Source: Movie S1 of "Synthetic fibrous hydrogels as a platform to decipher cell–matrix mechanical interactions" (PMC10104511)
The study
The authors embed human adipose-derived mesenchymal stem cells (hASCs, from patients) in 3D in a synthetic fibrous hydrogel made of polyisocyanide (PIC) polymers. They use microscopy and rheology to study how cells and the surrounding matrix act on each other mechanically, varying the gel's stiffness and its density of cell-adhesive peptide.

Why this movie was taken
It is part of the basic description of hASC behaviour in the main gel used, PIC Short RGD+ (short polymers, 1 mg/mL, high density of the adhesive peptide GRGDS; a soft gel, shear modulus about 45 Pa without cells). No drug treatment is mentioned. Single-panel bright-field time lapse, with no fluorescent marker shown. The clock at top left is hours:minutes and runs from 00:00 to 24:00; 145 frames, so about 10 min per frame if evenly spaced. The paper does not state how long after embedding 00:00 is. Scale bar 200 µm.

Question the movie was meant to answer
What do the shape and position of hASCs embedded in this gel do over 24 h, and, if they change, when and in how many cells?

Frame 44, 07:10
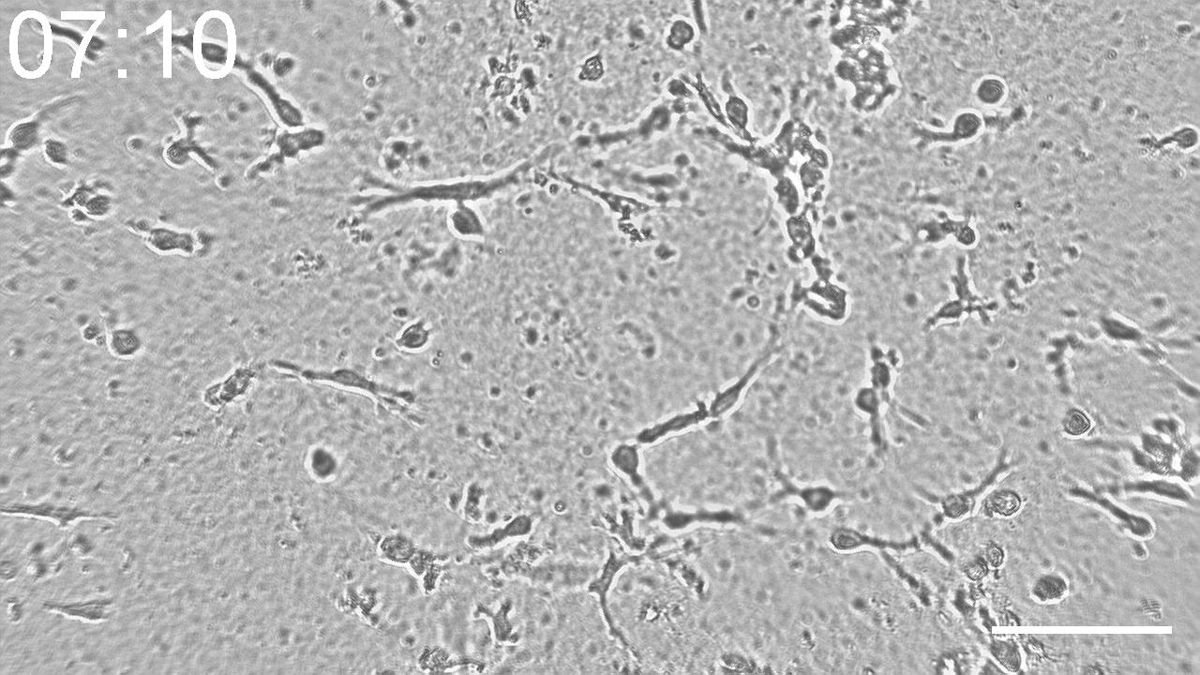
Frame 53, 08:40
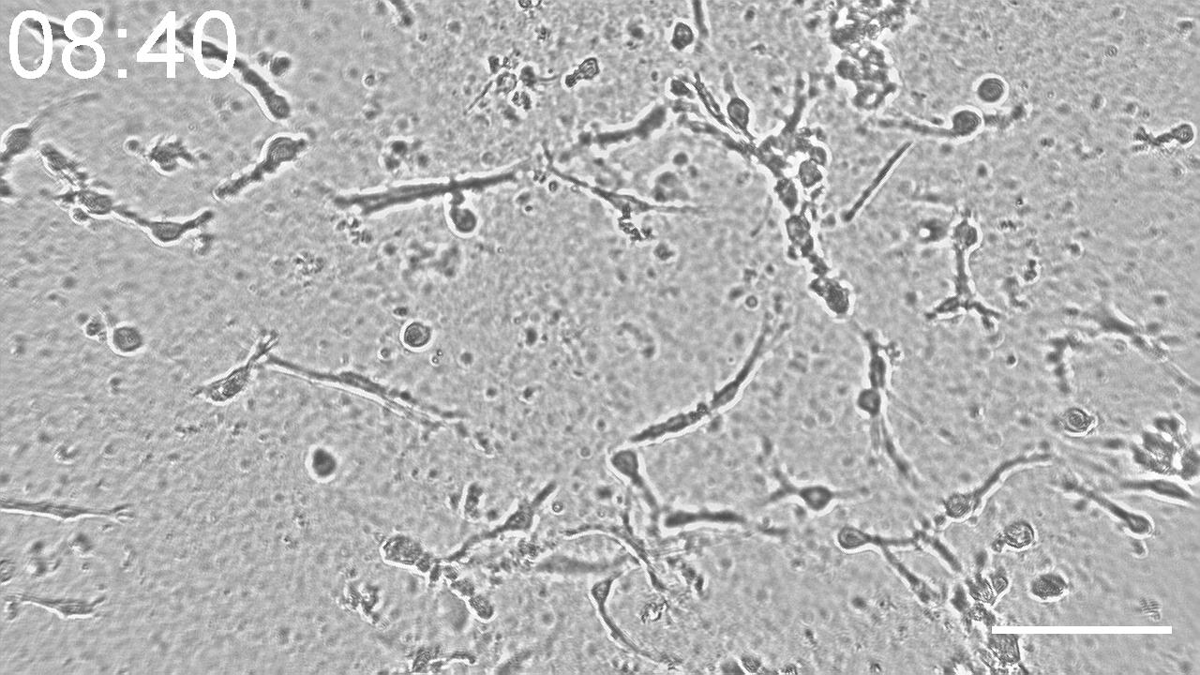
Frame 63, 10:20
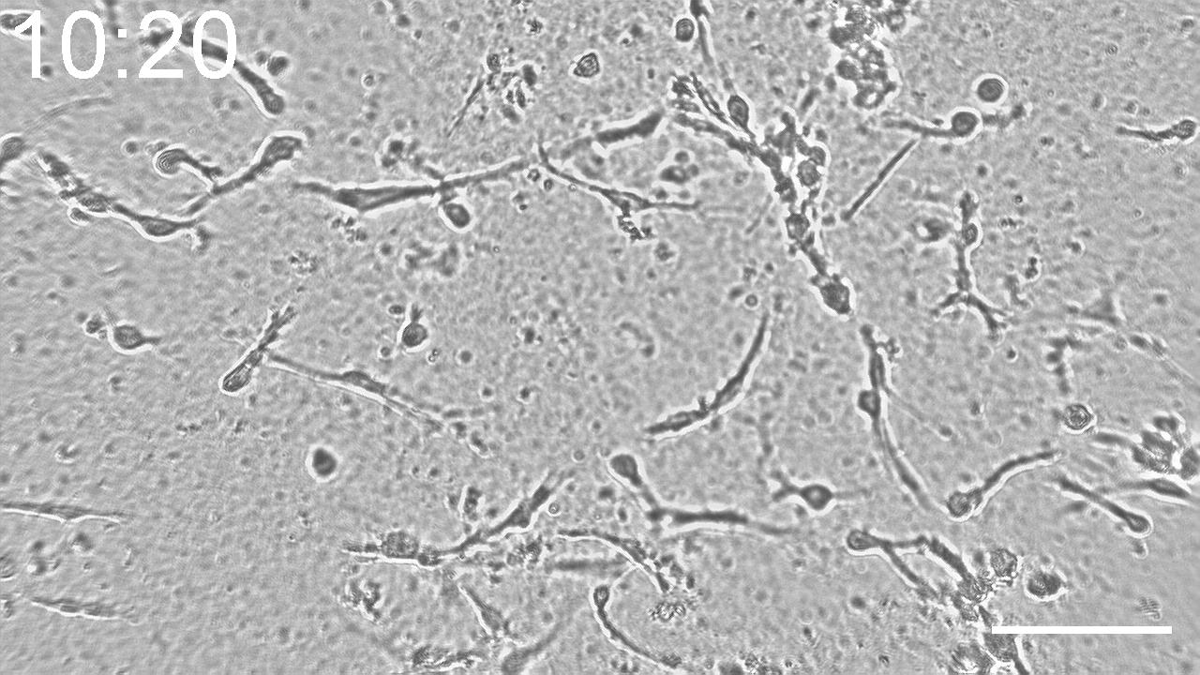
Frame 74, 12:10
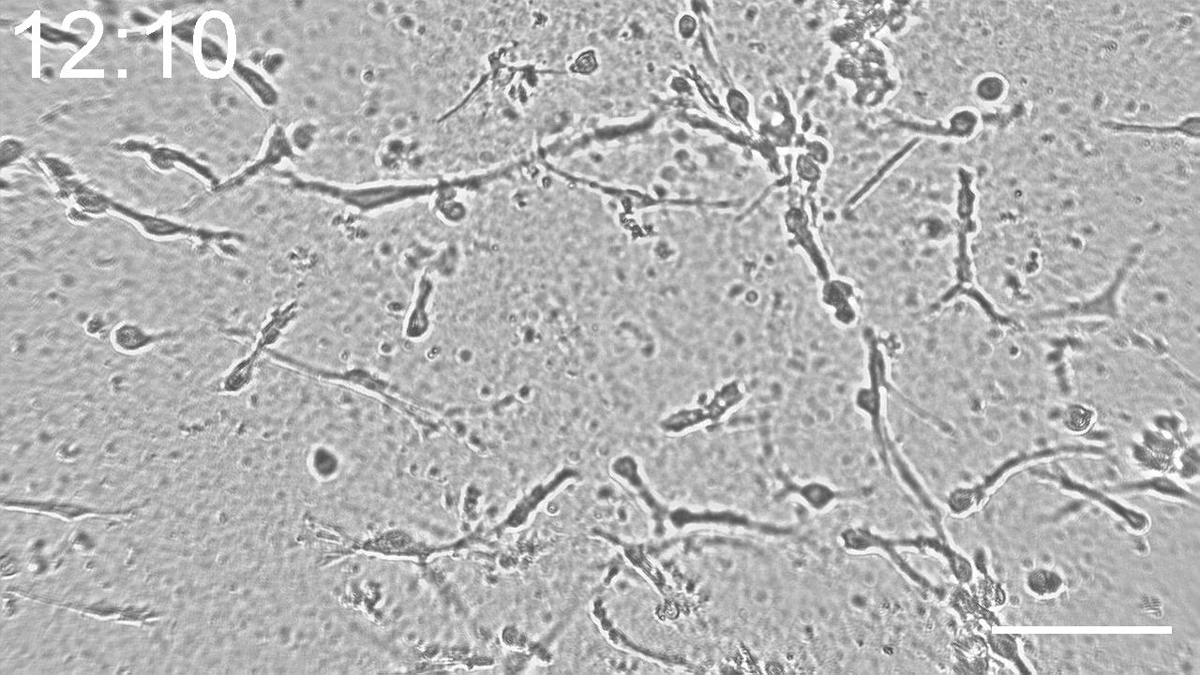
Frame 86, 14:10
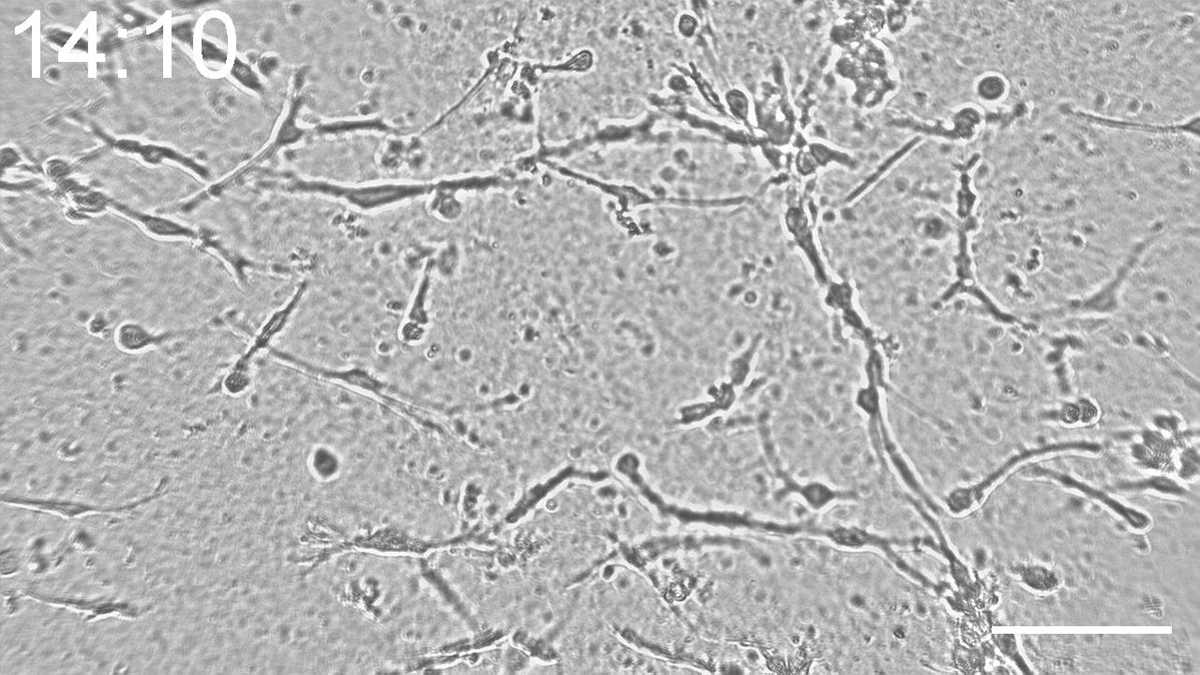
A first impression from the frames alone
The central spindle re-enters the same curved corridor after each retraction. The upper process follows a gentle arc past the same ring-shaped speck at 07:10-10:20. It is lost by 10:40, regrows along nearly the same arc by 16:00-17:50, is lost again, and by 24:00 follows it a third time to the main chain. Faint spots remain near the former track after some retractions. The gel could hold a memory of the track as displaced or bundled fibres, left-behind membrane, or deposited matrix. That would be notable in a network that proteases do not cut and that springs back elastically. A steady pull or signal from the main chain could give the same route.

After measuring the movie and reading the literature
A cell arm regrew once along its path
In a soft synthetic fibre gel, one stem-cell arm vanished within ten minutes and later regrew within a few micrometres of its old line, but this happened clearly only once, and the next arm to head for the neighbouring cells took a different line.

The test that would decide the cause, labelled gel fibres along the vacated track, cannot be run on this bright-field movie, and the tests that could be run mostly went against the claim of a repeated return. What survives is one event in one corridor.

An elongated cell body, which starts as a cluster and may be more than one cell, sends an arm toward a chain of neighbours. By f50 it has met a process from a chain cell; the arm straightens, is whole at f64 and a stub at f65. Hours later it regrows. At f93-99 its centreline lies 1.7-2.2 px from the old line if registered on a nearby speck, or 2.2-3.4 px if registered on distant gel; by f108 this is 4.8-6.6 px. The first arm had itself wandered by 8 px while forming. So the re-entry is seen, within about 2-4 µm at first.

The other return claimed fails. The second loss is partial, so the lower corridor is never emptied. Afterwards the arm forks. The right branch keeps near the old line but fades before the chain. The branch that continues to the chain lies 12-21 µm away, mostly bows the other way, and meets the old line only at the top.

Nor does the shared curve argue for memory. The arc bows by under 2 px on average over the upper segment, and a straight line between the second arm's own ends is only about 1 px worse as a match. The vacated arc is indistinguishable from background (|z| below 0.5), whereas the same measure gives -12 to -15 with the arm present. The faint spots lie beside the track and predate the retraction.

At the first loss a speck ahead of the tip moved about 2 px while distant gel barely moved, which suggests the arm was pulling on the gel; no such recoil could be separated at the second loss. A stationary body with a lasting axis and a common target is therefore the simplest cause, by inference. A plastic fibre track may add to it: in this gel about 75% of densified volume persists after cytochalasin D, tunnels remain, and fibre tracks join neighbouring cells. The premise of elastic recovery is wrong. Lasting densification after protrusions withdraw is published in another plastic gel.

A field-wide test gave modest reuse (19% against 7.5%), with only 5 of 42 patches mostly on old sites, and it missed the focal regrowth; it settles nothing.

Verdict: 1 re-entry, not repeated; cause untested; ordinary unless seen in many cells with labelled fibres.

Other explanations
1. Plastic track of densified or bundled PIC reused in episode 2 (about 20%; could act together with the pull). For: close overlap in 1 event; about 75% of densified volume stays after cytoD; fibre track between two cells at 7 h; tunnels at 7 d. Against: no bright-field trace (bright field may miss fibres), curvature match uninformative, new branch ignored the lower track.
2. Membrane or deposited matrix left behind (about 5%). For: known elsewhere. Against: spots lie off the arc and predate the retraction.
3. Chance (about 8%). Ends differ by about 4 px over about 75 px, roughly 3 degrees; a uniform +/-45 degree cone would give this in about 7% (my estimate, higher for a polarised cell). The corridor was picked after watching the movie.
4. Artefact: process left focus at f65 (about 2%). Against: stub with beaded tip, rounded soma and recoil together.

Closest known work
Nearest: PMC6175826 (passages opened). Cancer cells in plastic gels cycle protrusions out and in, densified matrix persists where protrusions retracted, and channels so opened are then migrated through without proteases. Same: protrusion-retraction cycles and lasting tracks in a plastic gel. Different: cell type, gel, scale (10-20 µm or more; here about 80-100 µm). Left as new: only one hASC process in PIC regrowing near its old line, with no fibre evidence.
PMC10104511 (source; passages, figures, SI opened): same cells and gel; tunnels, inter-cell fibre tracks, plastic remodelling; no reuse by the same process.
PMC8257581 (passages opened): MDCK cells on micropatterns return to visited areas via deposited footprints; whole-cell 1D/2D motion.
PMC10431708 (passages opened): fibroblast membrane tracks, also in 3D collagen, guide cancer cells; different follower.

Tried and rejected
Withdrawn from my first draft: that the curvature match exceeds what shared endpoints predict. A check shows the excess is only about 1 px.
Corrected: first-draft offsets relied on registering to the ring, which recoils; far-gel registration gives larger offsets. My first left-branch trace was forced at least 7 px away by its search band; the free-band trace in a check confirms the separation.
Field-wide reuse test: 42 non-focal new patches; 19% of area on formerly occupied pixels against 7.5% locally expected (bootstrap difference 0.04-0.19), but only 5 of 42 had more than half reuse. The null ignores cell axis, patches are not independent, and two high-reuse sites viewed were a chain junction and another cell's process. It returned 1 focal patch, the new left branch, with reuse 0, and missed the seen episode 2 regrowth, so its sensitivity is poor. On-off-on map is dominated by wobble.

